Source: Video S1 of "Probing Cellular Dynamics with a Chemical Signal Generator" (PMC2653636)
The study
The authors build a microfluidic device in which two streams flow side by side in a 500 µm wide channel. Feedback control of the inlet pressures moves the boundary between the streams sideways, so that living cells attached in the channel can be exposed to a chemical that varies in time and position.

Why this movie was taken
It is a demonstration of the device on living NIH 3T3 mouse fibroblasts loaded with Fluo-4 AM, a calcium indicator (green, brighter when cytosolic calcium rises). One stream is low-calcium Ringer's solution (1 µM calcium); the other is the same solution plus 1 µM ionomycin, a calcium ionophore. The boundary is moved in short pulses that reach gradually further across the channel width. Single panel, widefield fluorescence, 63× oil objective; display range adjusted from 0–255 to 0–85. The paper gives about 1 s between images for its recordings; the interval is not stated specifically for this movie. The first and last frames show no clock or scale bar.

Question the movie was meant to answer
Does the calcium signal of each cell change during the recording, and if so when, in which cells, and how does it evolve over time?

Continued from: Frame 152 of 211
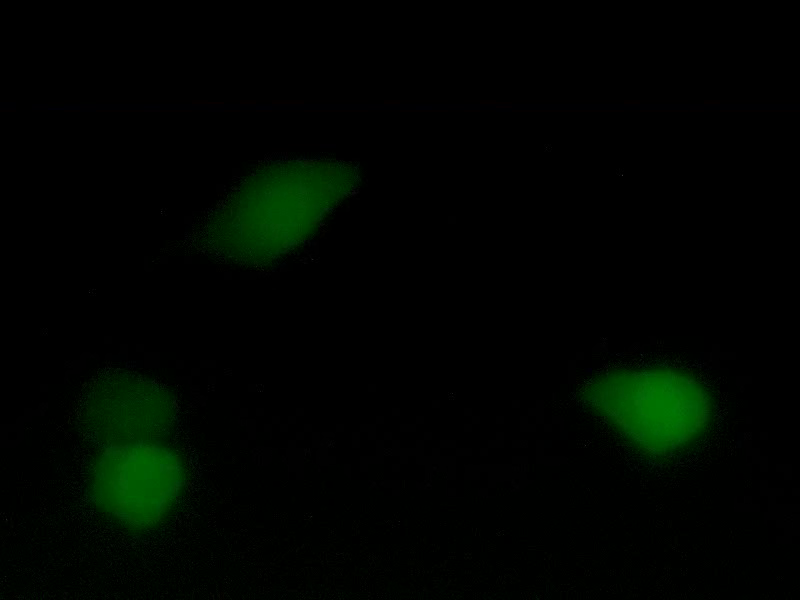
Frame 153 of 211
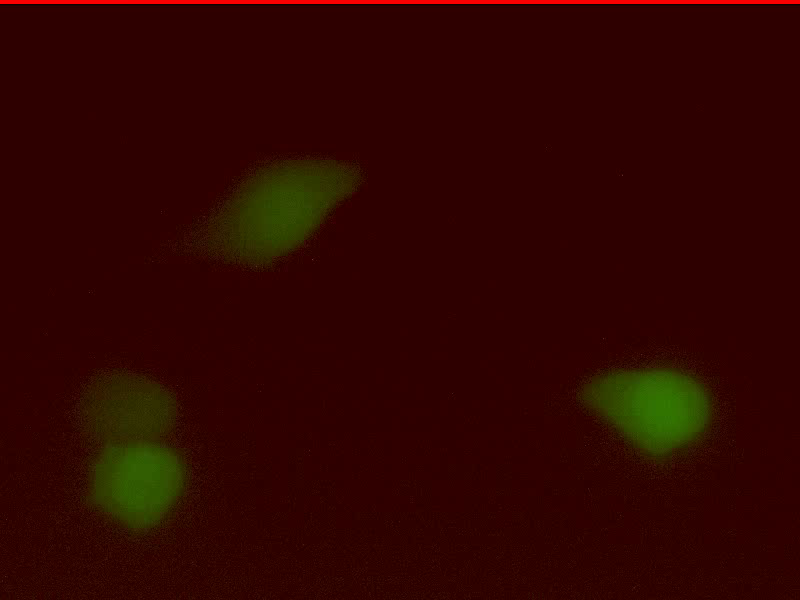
All four fibroblasts are probably meeting ionomycin for the third time, before any visible new calcium rise. The stream overlay has returned and reaches still further than in the second pulse, with its edge now at the far limit of the field beyond the spindle-shaped cell. Beneath the tint, each Fluo-4 signal is essentially unchanged from one frame ago. The spindle's tail and the faint partner's rim look slightly clearer, but the tint could lift such dim pixels on its own. This matches the onset lag of both earlier pulses.

The overlays began at frames 33, 93 and now 153, so each cell has had about 60 frames between pulse onsets, though the faint partner and spindle-shaped cell were first fully covered in the second. This pulse tests whether SERCA refilled the ER enough for another release. The teardrop-shaped cell starts from the highest signal, so its further gain may be limited if its Fluo-4 is nearer saturation or its stores are partly depleted.

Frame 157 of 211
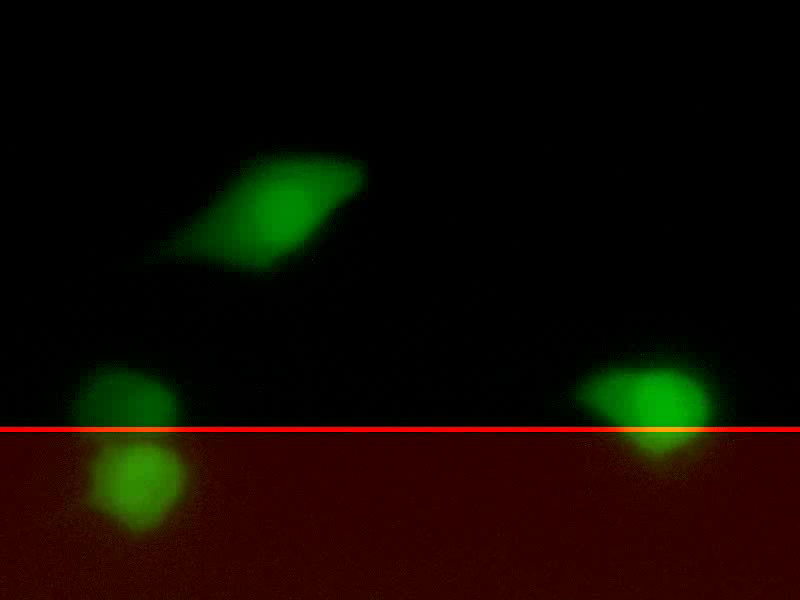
All four fibroblasts raise their cytosolic calcium again in response to the third ionomycin pulse. Under the unchanged tint, each Fluo-4 signal is clearly higher within one frame, by about 10–30%, and keeps climbing in every step since. The ER therefore probably still holds releasable calcium after earlier doses, although entry from the bath may contribute. The teardrop-shaped cell rises too despite its high start, so its indicator was not saturated and its stores were not empty. The cells again rise together, as in the second pulse.

The spindle-shaped cell's thick middle is again its brightest part, while its tail reappears. The faint partner gains across its body.

The stream is now withdrawing: its edge lies near the border between the pair's members and crosses the teardrop-shaped cell, supporting the earlier reading of the overlay's loss. The spindle-shaped cell and most of the faint partner are already outside, yet both are brighter than one frame ago. Because the lost tint would have added signal rather than hidden it, they are still climbing, as expected if membrane-held ionomycin outlasts the pulse.

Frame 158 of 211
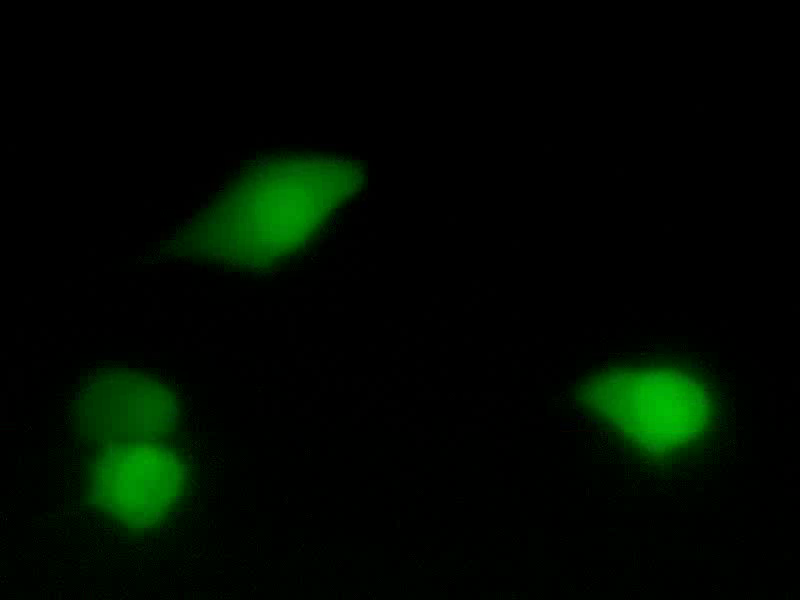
All four fibroblasts edge their calcium up once more as the marked ionomycin stream finishes withdrawing. The spindle-shaped cell, outside the tint in both frames, gains about 3% through its body and tail. The exposed part of the faint partner gains about 3% and the teardrop-shaped cell about 4%. These steps are small but larger than resting flicker, and they are shared by separate cells. They are also smaller than the previous frame's gains, so the rise is levelling off. The pair's bright cell gains a similar amount, although it has just lost its tint and is a less direct comparison.

No cell falls as the pulse ends, which matches the second pulse. Ionomycin already in the membranes probably still leaks calcium slightly faster than SERCA and plasma-membrane pumps remove it. The part of the teardrop-shaped cell that was still under the stream shows no separate local rise, as expected if calcium is already elevated throughout that cell.

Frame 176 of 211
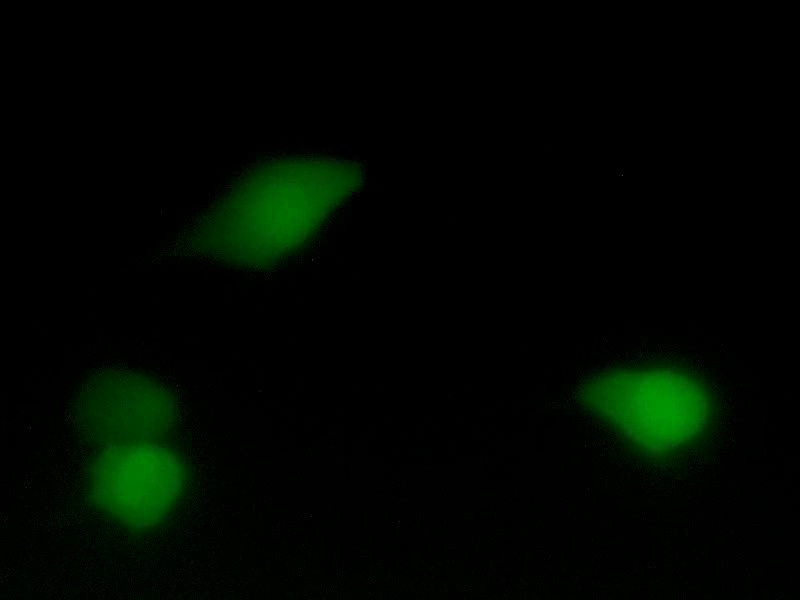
All four fibroblasts peak together one frame into this interval and are clearing calcium again, so their pumps still work after repeated ionomycin. Fluo-4 stays near its peak for about four or five frames, then fades smoothly across each cell, with no new spike or marked stream.

The third peak is lower than the second in every cell. Measured from the level just before each pulse, the third rise is only about 70% of the second, and the share is almost the same in all four. The marked exposure was no shorter, and slow bleaching on the scale seen in the unexposed spindle-shaped cell, a few percent per 60 frames, is too small to explain it. Calcium stores that refilled only partly in a calcium-poor bath would fit, but so would a weaker effective dose, and the near-identical share in all cells favours some shared cause.

By the end, each cell has lost about 55% of its third rise. As before, the dim cells fade further into the background and the teardrop-shaped cell stays brightest, but the pace relative to each rise is the same. The spindle's bright centre fades with its cytoplasm. Dye loss looks an unlikely main cause of the falls, because later pulses restored strong signals. Recovery is still incomplete.

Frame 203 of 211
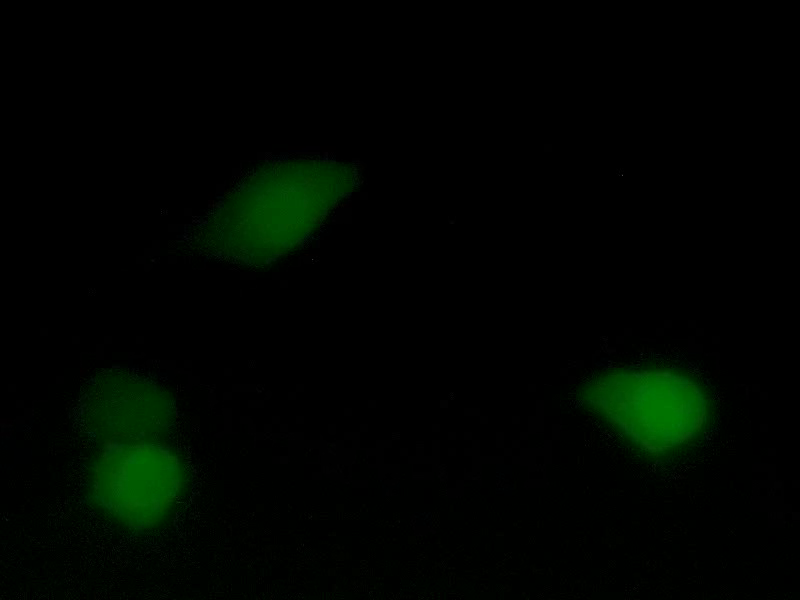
All four fibroblasts continue to pump calcium down after the third ionomycin pulse, and none starts a new rise. Fluo-4 fades smoothly throughout each cell, and by the end of this interval every cell is back at the level it held just before the third pulse. The spindle-shaped cell's tail sinks into the background and its centre stands out less as the whole cell dims. The steps become smaller toward the end, which fits a weakening leak and pumps that slow as calcium drops.

All four recoveries again run in parallel, with a time constant of roughly 25 frames, similar to that after the earlier pulses. The cells have therefore not grown slower at clearing calcium with repeated exposure. They have still not returned to their starting signal, so some leak, or some other lasting shift in resting signal, remains. No cell rounds up, blebs or abruptly loses its dye, so these brief doses cause no obvious membrane damage here. No stream overlay appears; at the earlier 60-frame spacing, a fourth pulse would fall just after the recording ends.

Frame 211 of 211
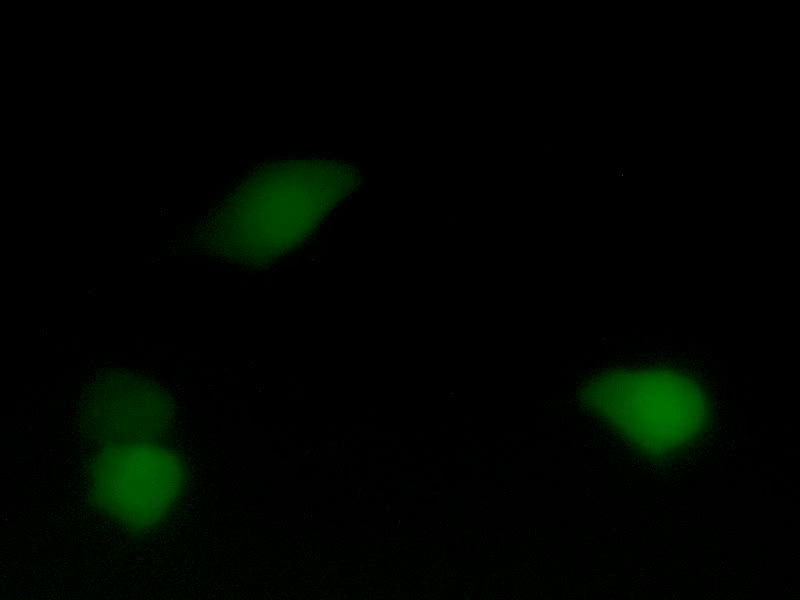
All four fibroblasts end the recording still in the slow tail of their third recovery, with the pumps a little ahead of the remaining calcium leak. Over these eight frames Fluo-4 falls by about 4–5% in the pair's bright cell and the teardrop-shaped cell, about 6% in the spindle-shaped cell and about 10% in the faint partner. All four now sit slightly below their level before the third pulse but still about 17–19% above their starting signal. No cell starts a new rise and no stream overlay appears, so the movie stops before any fourth pulse, and full recovery is not shown.

Across the recording, each cell's calcium rose within about a frame of the marked ionomycin stream reaching or nearing it, peaked some five or six frames later, then fell over tens of frames at a pace common to all four. The spindle-shaped cell's silence until the second pulse is the clearest evidence that position set who responded. Repeated rises suggest that the ER kept releasable calcium, but these frames cannot separate that from entry across the plasma membrane.

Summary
Ionomycin carries calcium across fibroblast membranes, and Fluo-4 reports the balance between that leak and removal by SERCA and plasma-membrane pumps. All four cells held steady until the first marked pulse at frame 33. One frame later the pair's bright cell, its faint partner and the teardrop-shaped cell were raising their calcium, and by frames 38–39 they peaked about 103%, 75% and 49% above rest, while the spindle-shaped cell, far outside the marked stream, stayed at baseline. The wider pulses starting at frames 93 and 153 raised calcium in all four cells together, again within one frame. Each marked pulse lasted four or five frames. Calcium peaked two or three frames after the stream had withdrawn, then fell over tens of frames, probably as ionomycin left the membranes and the pumps regained control. Half of each rise was lost in about 16–20 frames, at nearly the same pace in every cell. If frames are about 1 s apart, onsets were about a minute apart. Repeated rises in a low-calcium bath suggest releasable ER calcium remained, but entry from outside is not excluded. The third recovery was slowing and unfinished at frame 211, with every cell still about 17–19% above its starting signal.

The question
Yes: calcium changed in every cell. The pair's bright cell, its faint partner and the teardrop-shaped cell rose three times (frames 34–39, 94–99 and 154–159). The partner's first rise is very probably its own, because its far side brightened much more than its neighbour's halo would explain. The spindle-shaped cell rose only in the second and third pulses, which makes exposure, rather than inability to respond, the likely reason for its first silence. Falls followed at about frames 39–92, 99–152 and 159–211. The size of the rise depended on pulse: the teardrop-shaped cell and the partner rose about two and a half times more when fully covered, the bright cell about equally in the first two pulses, and all four cells only about 70% as much in the third pulse as in the second. Absolute calcium remains uncertain, because Fluo-4 is uncalibrated.

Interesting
All four cells recovered in parallel after each pulse, with time constants of about 22–30 frames, whatever their rise or exposure history. I am confident of the pattern. It suggests that a shared step, perhaps ionomycin leaving the membranes, sets the pace rather than each cell's pumps, but that is a guess. Blocking SERCA with thapsigargin, or changing the flow speed, would help tell these apart.

The third rise was about 70% of the second in every cell, although the marked exposure was no shorter. Incomplete ER refilling in a calcium-poor bath would fit, but a weaker effective dose would too. I am confident of the size and unsure of the cause. An ER calcium sensor, with a tracer dye in the stream, would separate them.

The teardrop-shaped cell brightened throughout its body in the first pulse although the drawn stream touched only one corner, and the faint partner responded while mostly outside. Calcium or ionophore may spread inside a cell or between touching cells, or ionomycin may diffuse past the drawn edge. I am confident of the responses but unsure of the route. Adding a tracer dye to the stream and imaging faster would map the real edge and any wave.

